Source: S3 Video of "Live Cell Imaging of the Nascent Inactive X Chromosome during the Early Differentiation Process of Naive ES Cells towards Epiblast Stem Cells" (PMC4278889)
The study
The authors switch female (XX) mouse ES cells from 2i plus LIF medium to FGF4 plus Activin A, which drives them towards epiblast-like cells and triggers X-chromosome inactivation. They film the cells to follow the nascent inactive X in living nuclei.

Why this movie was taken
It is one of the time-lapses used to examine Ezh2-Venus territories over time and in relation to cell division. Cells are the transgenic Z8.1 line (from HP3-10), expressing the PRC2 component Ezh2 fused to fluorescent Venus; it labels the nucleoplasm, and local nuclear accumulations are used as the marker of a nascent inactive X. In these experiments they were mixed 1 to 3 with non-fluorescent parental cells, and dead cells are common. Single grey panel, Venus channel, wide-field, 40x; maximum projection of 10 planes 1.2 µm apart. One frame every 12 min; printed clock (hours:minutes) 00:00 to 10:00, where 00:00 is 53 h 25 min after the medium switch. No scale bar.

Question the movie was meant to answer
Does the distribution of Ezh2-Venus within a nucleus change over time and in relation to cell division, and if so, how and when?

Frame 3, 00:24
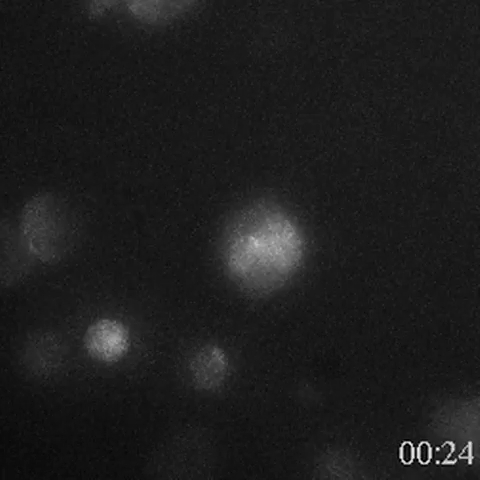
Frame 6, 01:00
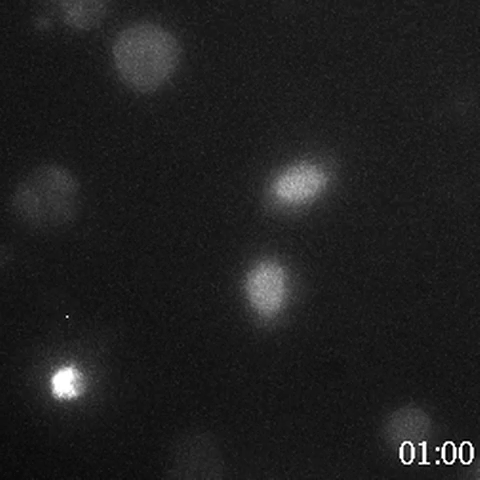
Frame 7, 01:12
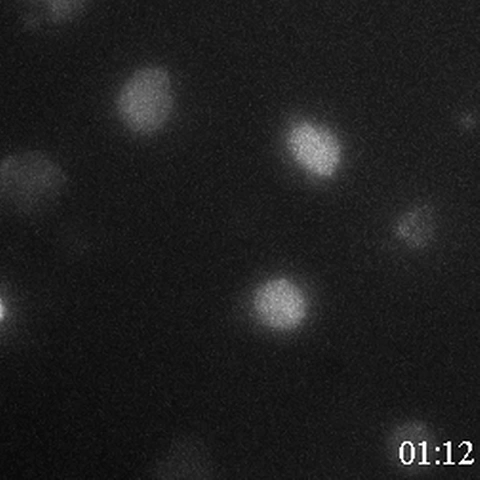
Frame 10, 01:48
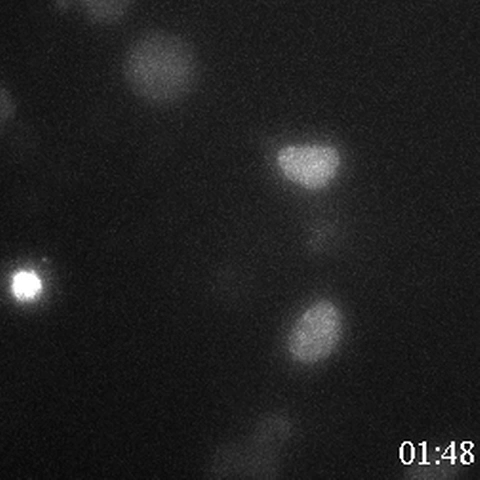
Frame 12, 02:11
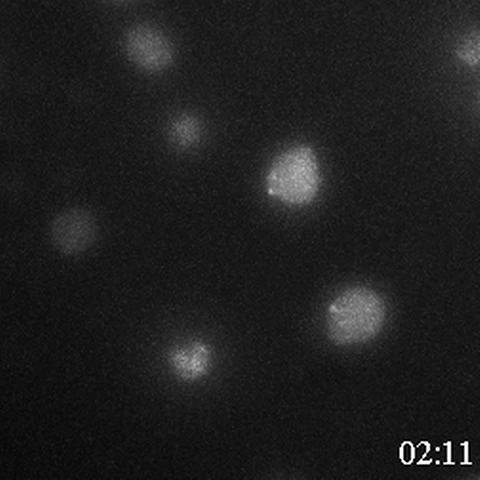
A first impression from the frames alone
PRC2 foci vanish through mitosis and return in both sisters together, about 70 minutes after the nuclei reform. Seen: two Ezh2-Venus foci before division, one remaining spot at 00:24, none at 00:36. Evenly grainy daughter nuclei last from 01:00 to 02:00; a small focus appears in each sister at 02:11 and two in each by 02:36. Nuclear Venus is already bright and the edges sharp during the gap, so global import of Ezh2 is not limiting. Inference: a separate step, such as Xist RNA re-coating, G1 timing or chromatin decondensation, gates re-recruitment, and sisters share its timing and its target sites. Known from other cells: Xist RNA leaves the inactive X in mitosis.

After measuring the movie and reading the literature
Polycomb spots vanish at division, then return
Two bright spots of a gene-silencing protein vanish when this stem cell divides and return in both daughters over an hour after they separate, as the source paper already reports for this same movie.

What could not be tested comes first. No Xist or H3K27me3 was filmed in these cells, chromosomes carry no label, and unprojected stacks are not available. The cause of the delay and the claim of shared target sites are therefore untested. The test of sister synchrony was run and did not support the claim: p = 0.11 on five pairs, and 1.0 without the pair that recovered in 12 minutes.

The pixels agree with the reader. The mother's two foci give way to a weak patch at 00:24 and nothing detectable at 00:36 or 00:47. The daughters stay grainy until both cross threshold at 02:11 (z 9.3 and 9.2), and both have two foci by 02:36 (crops). Injected spots like the first returning foci would have been found in 95-100% of trials, but half-strength spots mostly would not. The lower daughter's z of 5.6 at 02:00 and isolated values above 6 in S4's gap leave weak residual foci possible. Nuclear signal is as bright in the gap as later, so import is an unlikely limit.

Loss through division was seen in 7 of 7 divisions in five movies, one of them (S5) by eye only. Return times vary: 72 minutes in both daughters here; roughly 48-72 minutes in S2's first division and S6; 72 and 96 in S4; 12 in S2's second; and hours in S5. Seventy minutes is not a constant. Sisters returned within one frame in 4 of 5 divisions with both returns measured, and two frames apart in S4.

The second division in this movie shows a focus in one of two nuclei at 10:00, 12 minutes after they were seen apart. The film stops there, so the other nucleus is censored.

A local G1 step is the best explanation. Fig. 2 supports Xist as a prerequisite: all 60 foci had a Xist cloud, and clouds precede foci during differentiation. Printed work fits: Xist leaves after metaphase and PRC2 is not enriched on the mitotic inactive X (PMC12431858), while H3K27me3 follows Xist by about 45 minutes (PMC7926250). None of this measures the step in these daughters.

The source paper presents this division as Fig. 3B with the same gap, 1 h 12 min. It reports a mean delay of 1.5 +/- 0.5 h, release in mitosis, shorter later delays and asynchronous return. What remains new is a detection limit, gap intensities and one final frame. The finding is real and already published.

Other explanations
1) Weak foci persist below detection (about 30%). For: half-strength spots are mostly missed; lower sister z 5.6 at 02:00; in S4, isolated z 6.1-6.5 in the gap. Against: matched spots are found 95-100%; authors checked single planes. 2) Blur: likely contributes in the rounded mitotic cell, as the paper concedes; about 10% for daughters, whose edges are sharp. 3) Import-limited: about 5%; the nucleus is already bright. 4) Sisters share timing more than unrelated cells (about 35%). For: sisters within one 12-min frame in 4 of 5 uncensored divisions. Against: S4 differs by two frames. Pairing test on 5 pairs: p = 0.11; without the S2 second division p = 1.0. The second division here is censored: its sister could have returned one frame later, so it neither proves nor refutes this (p 0.03 if one frame later, 0.27 if seven). Not established. 5) Venus tag alters binding: raised by the paper, untestable here. 6) Same target sites: untestable, no chromosome label.

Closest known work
Nearest: PMC4278889 (opened; source), same movie, lag and conclusion. Left over: gap nuclear intensity, a detection limit, and the single 10:00 frame. PMC12431858 (passages opened): PRC2 retained on mitotic chromosomes but not enriched on the inactive X; B-lineage cells, no live return time. PMC7926250 (passages opened): live Xist and H3K27me3, about 45 min apart at first silencing, not after mitosis. PMC12862363 (passages opened): CIZ1 assemblies on the inactive X lost in mitosis, re-formed in early G1. PMC8599922 (opened): nothing on mitosis found. The source's refs 34 and 35 (Ezh2 on mitotic inactive X) were not found in open search.

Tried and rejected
Dim-neighbour null: 19% exceed z 6 because some carry real foci; replaced by spot injection. First injection run used spots weaker than real foci; repeated at matched contrast. S4 sisters: first track jumped or merged; re-measured without tracking: left z 8.3 at frame 42, right 6.1 at frame 44, rising to 9.5. Counter-measurements kept: S4 isolated z 6.1-6.5 at frames 38-39; left nucleus falls to about 4 at frames 44-45 as it nears the image edge; S2 first division, daughter B dips to 4.2 after 6.9. S6: sisters z 6.9 at 06:24 and 06:36 (right, left), low-resolution recompressed file. My earlier reading that the second division here argues against sister synchrony is withdrawn: it is censored.

